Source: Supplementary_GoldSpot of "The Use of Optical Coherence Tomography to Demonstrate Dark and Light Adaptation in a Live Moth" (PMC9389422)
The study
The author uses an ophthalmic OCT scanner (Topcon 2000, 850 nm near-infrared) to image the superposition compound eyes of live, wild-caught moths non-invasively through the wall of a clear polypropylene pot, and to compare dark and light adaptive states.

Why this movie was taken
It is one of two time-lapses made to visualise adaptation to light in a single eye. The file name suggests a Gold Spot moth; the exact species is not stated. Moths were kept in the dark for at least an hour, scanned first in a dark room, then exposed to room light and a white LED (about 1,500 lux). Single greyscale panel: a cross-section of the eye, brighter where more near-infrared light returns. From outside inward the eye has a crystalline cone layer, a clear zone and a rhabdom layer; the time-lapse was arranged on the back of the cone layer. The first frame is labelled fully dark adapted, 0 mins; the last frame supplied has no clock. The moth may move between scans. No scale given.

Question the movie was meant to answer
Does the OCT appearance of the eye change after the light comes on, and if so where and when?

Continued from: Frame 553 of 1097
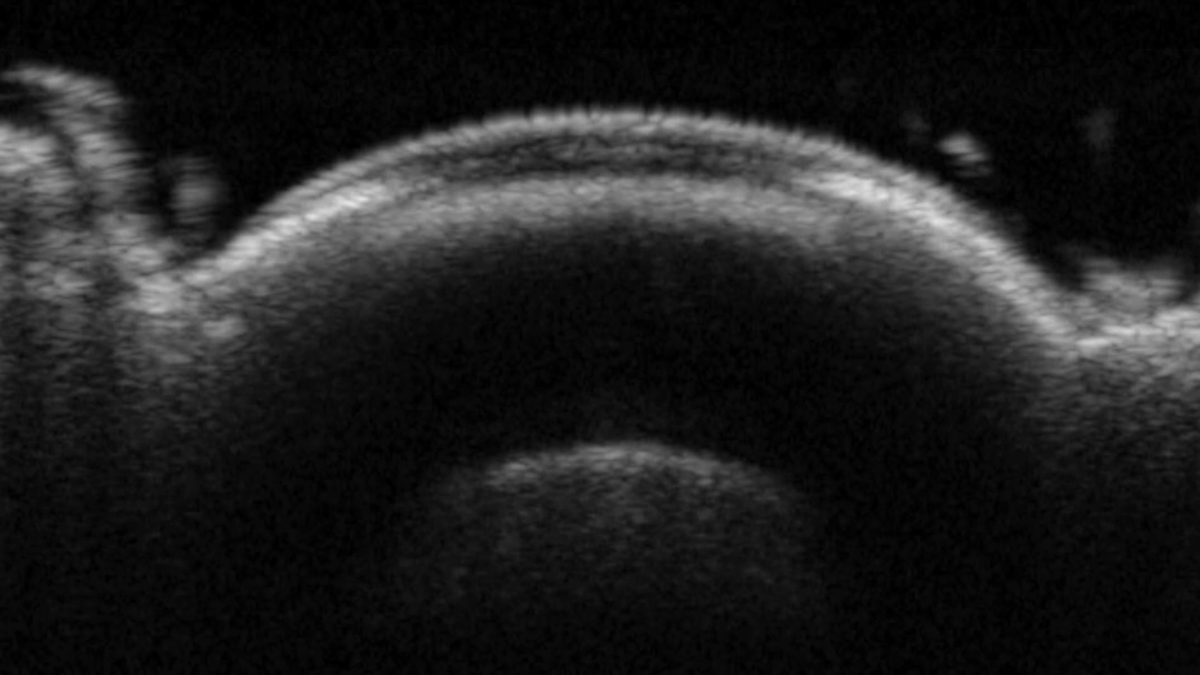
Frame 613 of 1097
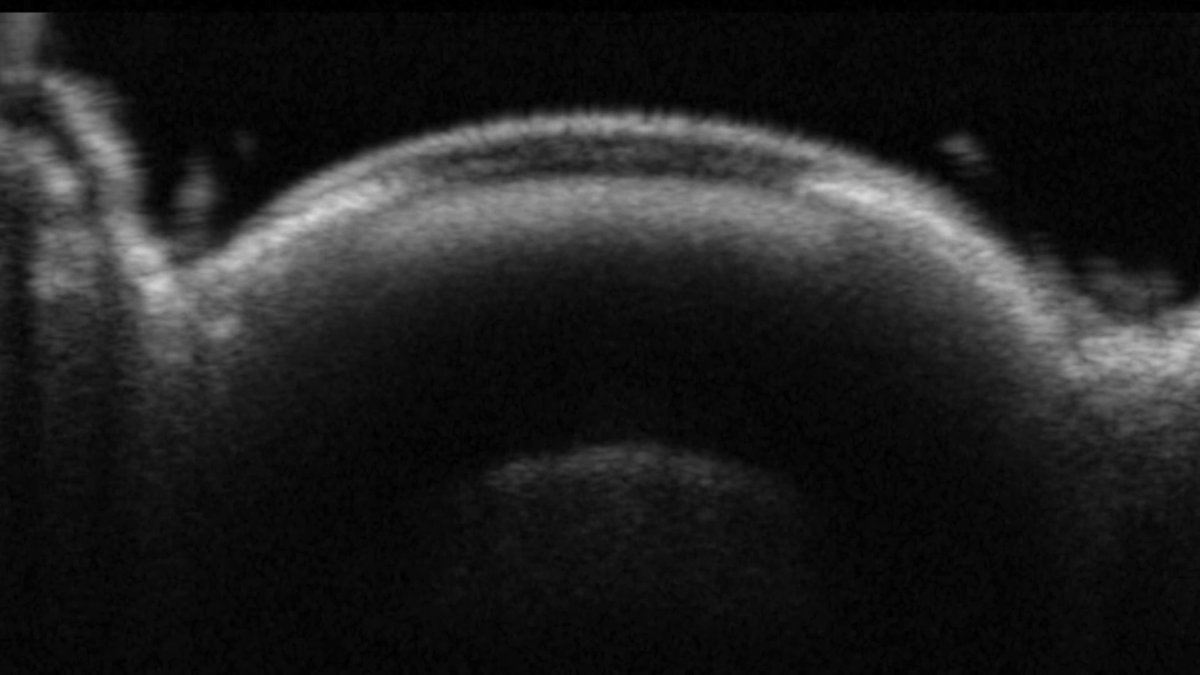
The eye at 18 minutes, the clock reading for the scan that replaced the 6.5-minute one, holds a broad scattering band behind its cones. With that scan standing alone, the band persists across the centre beneath a crisp, serrated cornea, so overlap did not create it. Scatter now falls to half its peak about 1.4 times as deep below the cornea as in the dark-adapted eye, and the rhabdom boundary keeps a little over half its former displayed brightness. This supports screening pigment having spread inward, and places the visible change somewhere in the unsampled 11.5 minutes between those scans. In a noctuid moth the pigment lies in secondary pigment cells that form the clear zone (PMC13086690), so granules are probably moving inward within such cells; what drives them is not reported here.

The next, undated scan now blending in suggests the response is still deepening: scatter reaches farther into the outer clear zone, and the rhabdom arc dims. More pigment in the path would explain both while shielding the photoreceptors further. Yet the arc still returns some near-infrared light, so shielding at this wavelength is incomplete. The eye margin and nearby scales have shifted too, so section angle and overlap may exaggerate the latest change.

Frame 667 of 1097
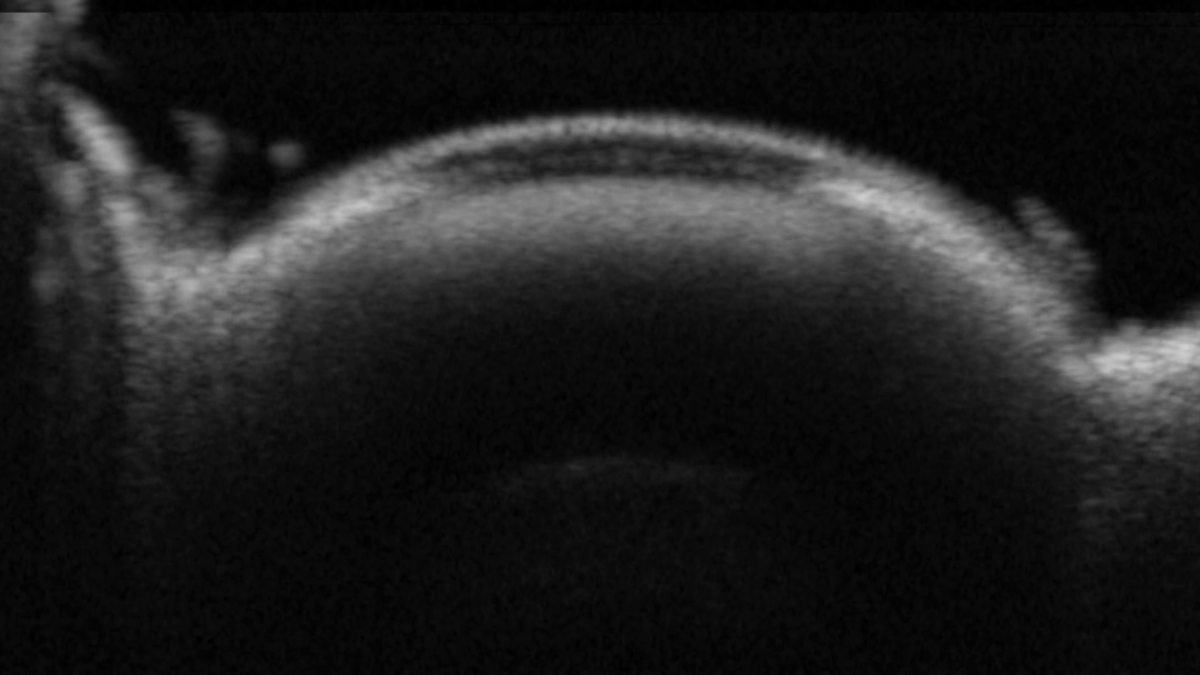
The eye is still closing its light path. At 21 minutes by the clock, and with that scan standing alone, the scattering band reaches about an eighth deeper below the cornea than at 18 minutes, and the rhabdom boundary returns a patchier arc at roughly a quarter of its 18-minute brightness. Both changes I saw last time were therefore real rather than products of overlap.

In the next, undated scan blending in, scatter from the cones reaches deeper again into the clear zone. The rhabdom region falls to a thin, faint arc, and the haze beneath it almost disappears. The cornea stays bright and nearly in register, so this is not a general signal loss. The band and the deep dimming advance together, as expected if pigment spreading inward along the pigment cells puts more scattering or absorbing material in a path the beam must cross twice. The arc loses proportionally more than the band gains in depth, so granules may also be growing denser within it. That would fit progressive shielding of the photoreceptors.

The altered antenna or scales beside the eye suggest a change in section or posture, which could add to the dimming.

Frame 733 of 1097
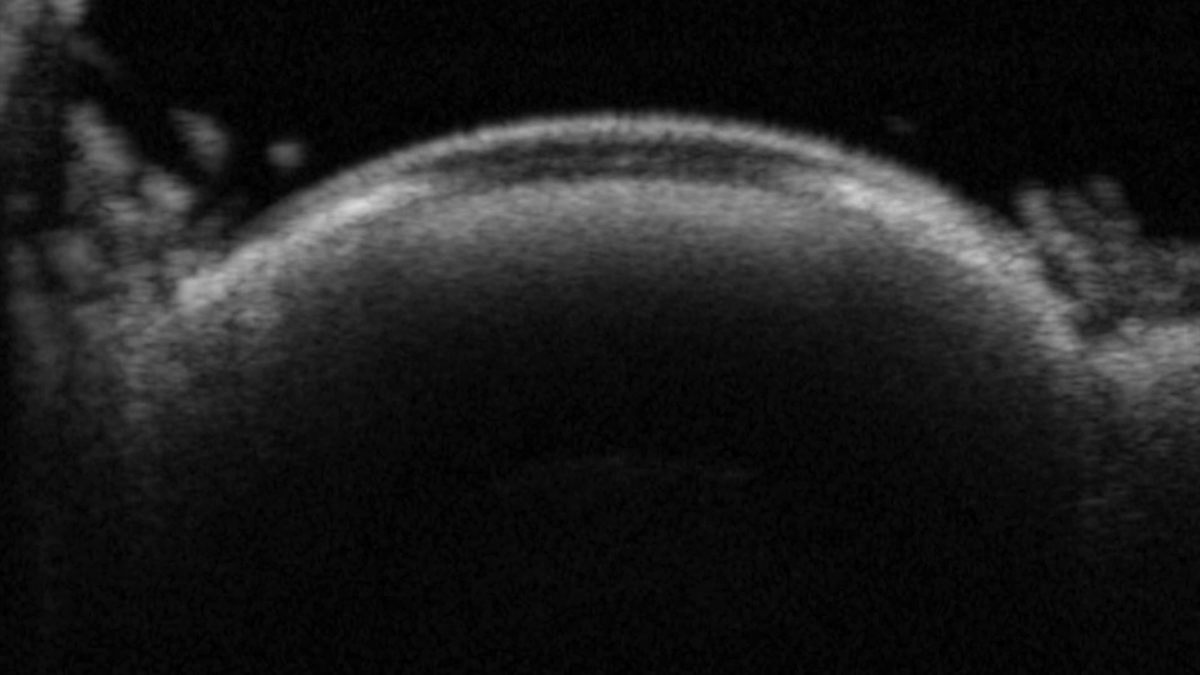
The eye has reached the state the author labels fully light adapted at 25 minutes. With that scan standing alone, the scattering band behind the cones is deeper than in any earlier scan, falling to half its peak about 1.7 times as deep below the cornea as in the dark-adapted eye. The rhabdom boundary returns only a thin, faint arc, under a tenth as bright as at the start. The loss of deep signal I described during the last blend was therefore real. Screening pigment dispersed behind the cones probably explains both. In moths generally, this blocks light from neighbouring facets so that each rhabdom depends more on its own, trading sensitivity for protection. The inner clear zone stays nearly dark, so any pigment there is hardly detected.

Another undated scan is now blending in. The rhabdom arc nearly vanishes without a second arc appearing, but scatter behind the cones reaches no deeper and its bright part looks slightly shallower. The incoming scan therefore also looks light adapted, without further inward spread. Changed scales at both eye margins make a different section or posture a ready explanation for both differences.

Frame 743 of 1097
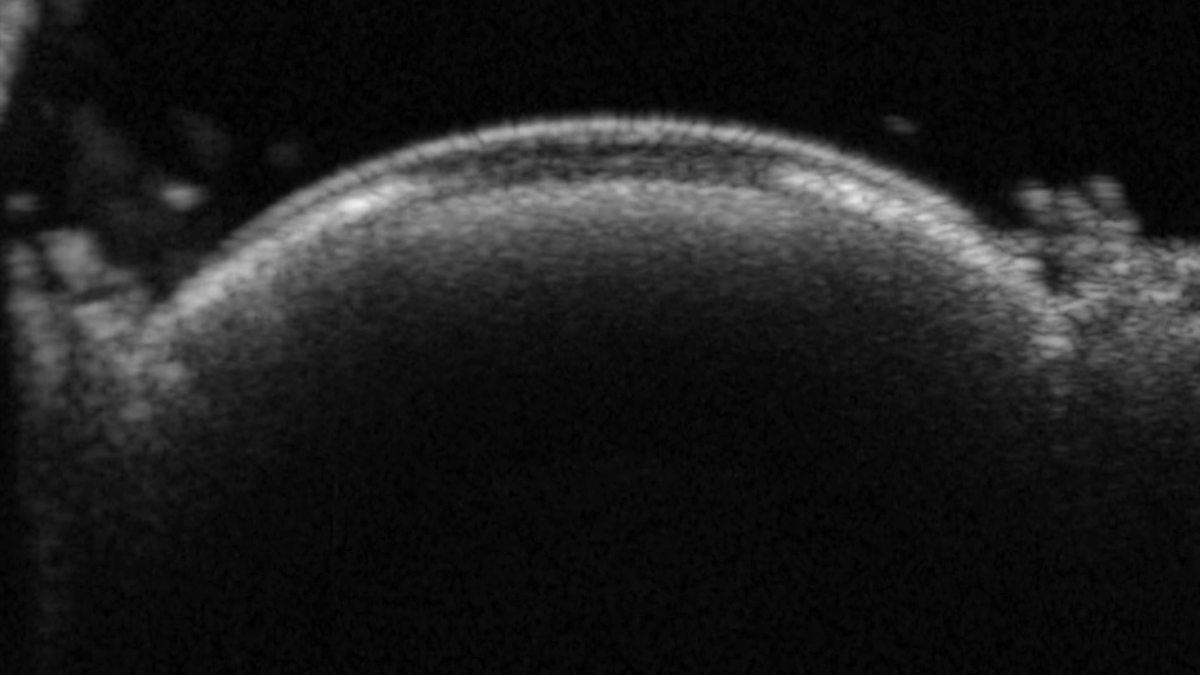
The eye stays light adapted, and so little near-infrared light now returns from its rhabdom boundary that the arc is no longer visible. As this later, still undated scan almost replaces the 25-minute one, the last trace of the arc fades in place and no second arc appears at another depth. The cornea and outer cone layers meanwhile become crisper, so neither a general loss of signal nor blurring explains it.

The scattering band persists behind the cones, but it is not deeper: its bright part has become shallower, while its faint tail reaches about as far into the clear zone as before. The loss of the last deep signal is therefore not matched by further inward spread of pigment. Granules may have become denser near the cones, but different scales and a shifted eye margin mean that section or beam angle could equally have removed an already faint arc and thinned the band. Its absence means the signal is below detection, not that the rhabdoms are completely shielded.

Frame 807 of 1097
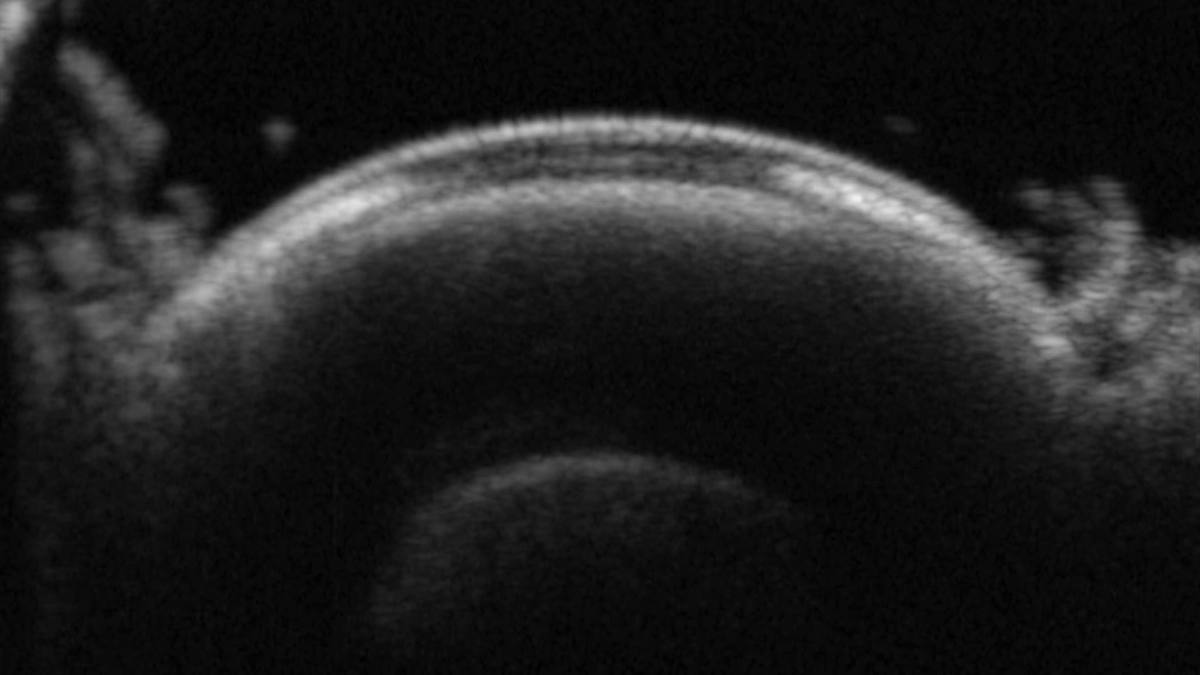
The eye now appears to be reopening its light path. A new label reads "beginning to dark adapt, 0 mins", so the scan I treated as a further light-adapted one is the starting point of recovery, and it holds unchanged, with a broad band behind the cones and no rhabdom arc.

In the next, undated scan blending in, the rhabdom boundary returns as a curved arc with haze beneath it and a fainter haze above. Scatter behind the cones shrinks to a narrower, better-defined edge across the centre. Overlap should blur that edge, so the incoming scan probably has a thinner band. Both changes reverse the light response, as expected if pigment cells are withdrawing granules between the cones and restoring superposition. This strengthens the pigment explanation for the earlier dimming.

Different antenna or scale structures beside the eye mean section or posture has also changed, and scatter remains on one flank. The fade cannot give the speed of recovery.

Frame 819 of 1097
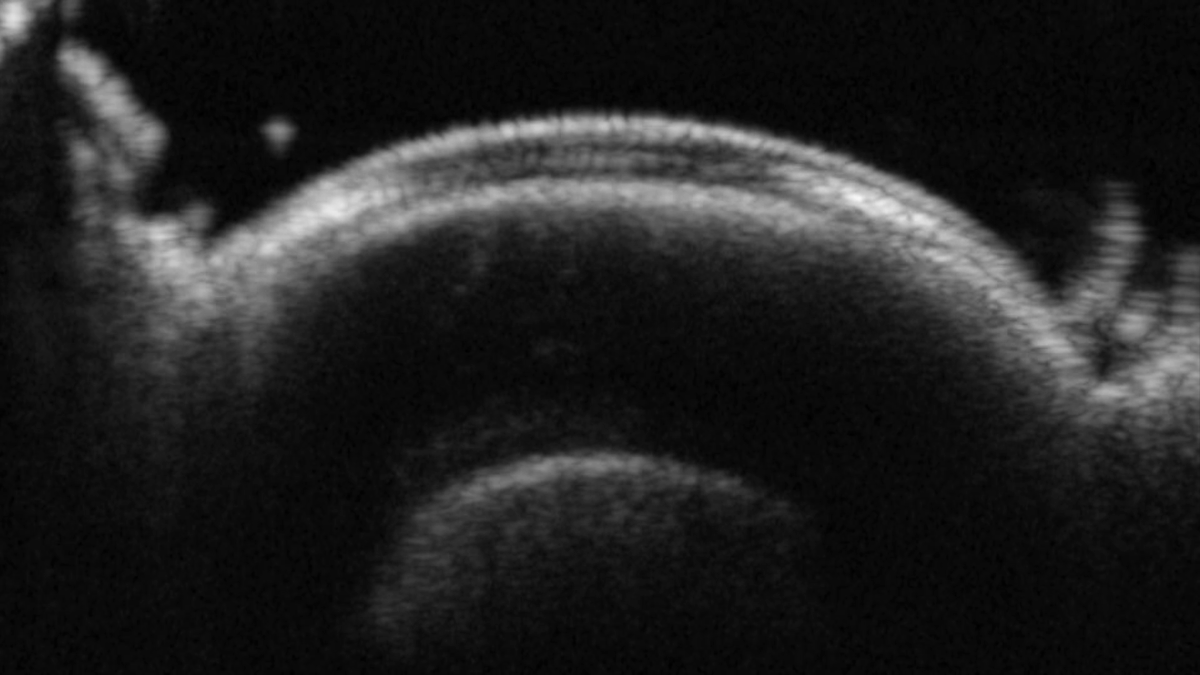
The eye has reopened much of its light path in this recovery scan, which now stands almost alone. Scatter behind the cones contracts to a narrower band with a clearer central edge, and the clear zone directly behind it darkens. The rhabdom boundary strengthens at constant depth, with the faint hazy band above it that the dark-adapted eye also showed. The thinner band I inferred during the overlap was therefore real. Pigment cells have probably drawn much of their screening pigment back toward the cones, letting light from more facets converge on each rhabdom again.

Recovery is incomplete even across the centre, however. Scatter just behind the cones remains well above its level in the first dark-adapted scan, with a longer tail into the clear zone, and the rhabdom return is weaker than it was then. Some pigment probably still lies inward of the cones. Faint flecks also appear in place within the clear zone, resembling those of the first scan, but they may simply lie in this section. Scatter also tails inward along the flanks, where oblique ommatidia could look the same. The eye margins differ too, so section or posture may contribute, and without a clock the recovery time remains unknown.

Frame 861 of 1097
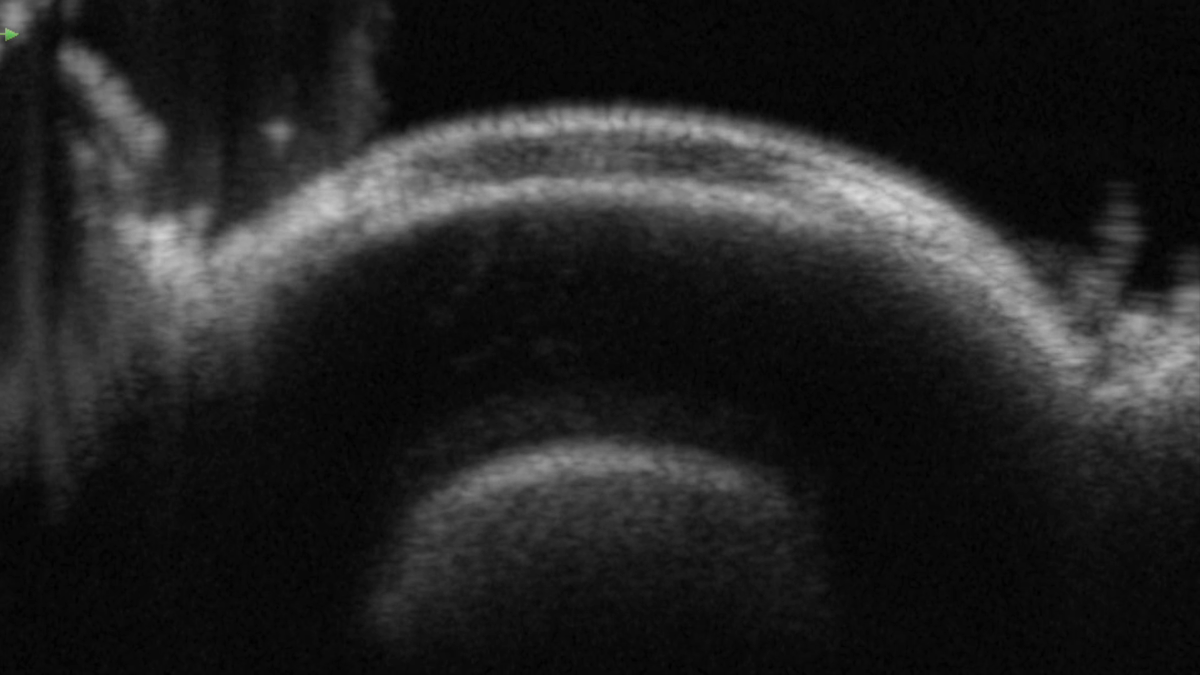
The eye had partly reopened its light path by 41 minutes, presumably counted from the start of dark adaptation. The 41-minute scan holds a much narrower cone band, a clear central edge and a strong rhabdom arc. Yet scatter just behind the cones is still about half its level at the start of recovery, and the rhabdom return is about three quarters of its original brightness, so some pigment had probably not returned. Pigment withdrawal became visible somewhere in that unsampled interval, so its speed remains unknown and cannot be compared fairly with that of the light response.

In the next, undated scan blending in, the cones keep their distinct inner edge and the scatter behind them weakens, while the rhabdom region returns more haze and its arc fills out on the side that was weaker. Continued withdrawal of pigment could do both; overlap might broaden the arc, but would not by itself darken the zone behind the cones. Cornea and arc both lie slightly farther outward, so the whole eye has probably shifted rather than its layers moving apart. Hair- or scale-like structures appearing at one margin also suggest a new section or posture, which could contribute.

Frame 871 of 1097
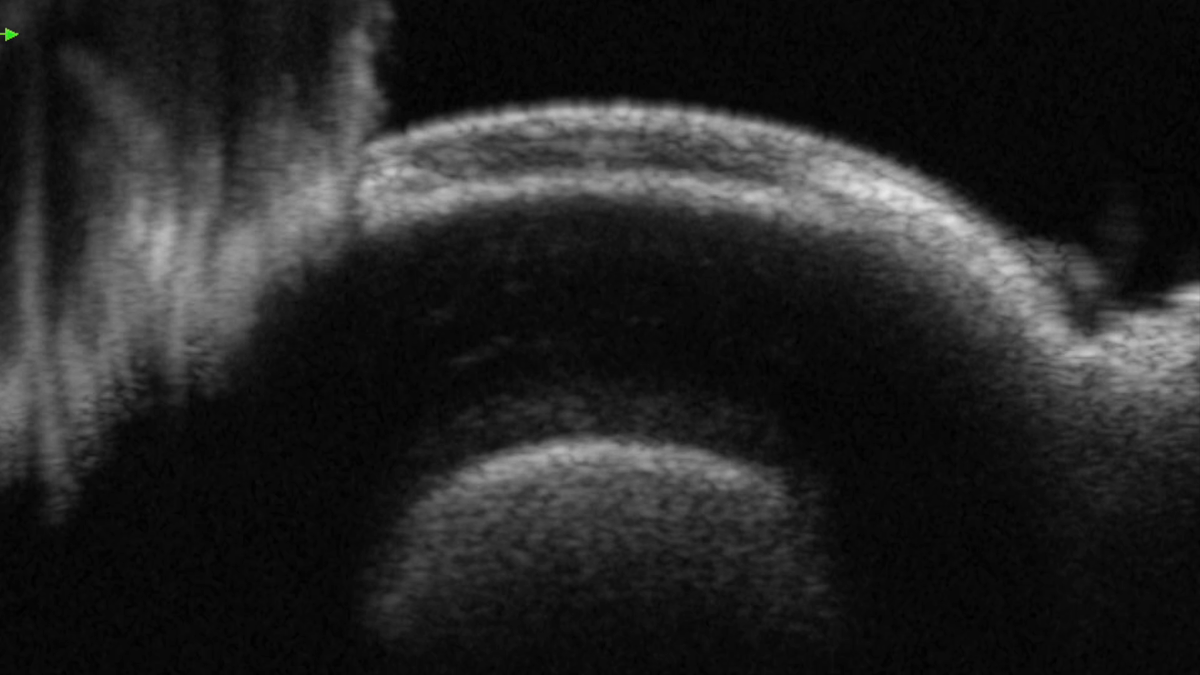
The eye is opening its light path further: this later, undated scan, now nearly alone, shows a more complete recovery than the 41-minute one. Its cones end in a narrow, distinct edge across the centre, and scatter directly behind them has dropped to less than half its 41-minute level. The fuller rhabdom return I suspected was overlap persists as the old scan fades: the arc becomes grainier and crisper at constant depth, while the haze above and below it strengthens. Pigment cells have probably continued to withdraw granules between the cones after 41 minutes, so more near-infrared light reaches the rhabdoms and returns. A better-aligned section could also brighten deep tissue, but it would less readily explain the thinner band, which varied far less among the early dark-looking scans.

Clear-zone flecks fade and appear in place, again favouring local structures over moving pigment. Dense scales or hairs now cover one flank, cutting off the visible cone layers abruptly, so pigment recovery there cannot be judged. The opposite flank still tails inward, as oblique ommatidia or residual pigment could.

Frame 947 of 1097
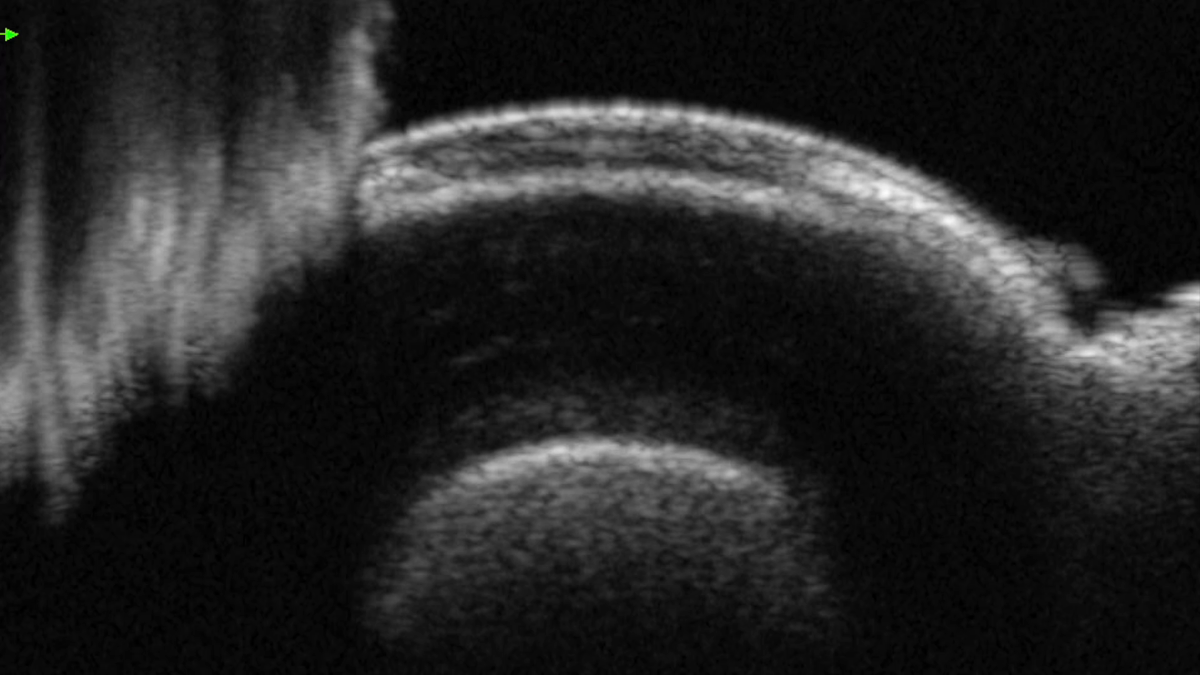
The eye is in an open-path, dark-adapted state at 90 minutes, presumably counted from the start of dark adaptation; the clock now dates the scan I had called undated. With the last traces of the 41-minute scan gone from beside the eye, the cones still end in a narrow central edge, and the rhabdom boundary returns a full arc with haze above and below it, about as bright as before the light. That fuller return was therefore not an overlap effect. Screening pigment has probably returned to lie between the cones, making the light response reversible in this eye.

Recovery evidently continued after 41 minutes. Scatter just behind the central cones was then about half its light-adapted level and has now fallen close to that of the first dark-adapted scan, a larger change than section differences produced among the early scans. The inward tail of scatter on the exposed flank persists this late and was present before any light response, which makes oblique ommatidia likelier than residual pigment. The eye looks unchanged over this interval because a single scan is being held, so this is not evidence of physiological stability.

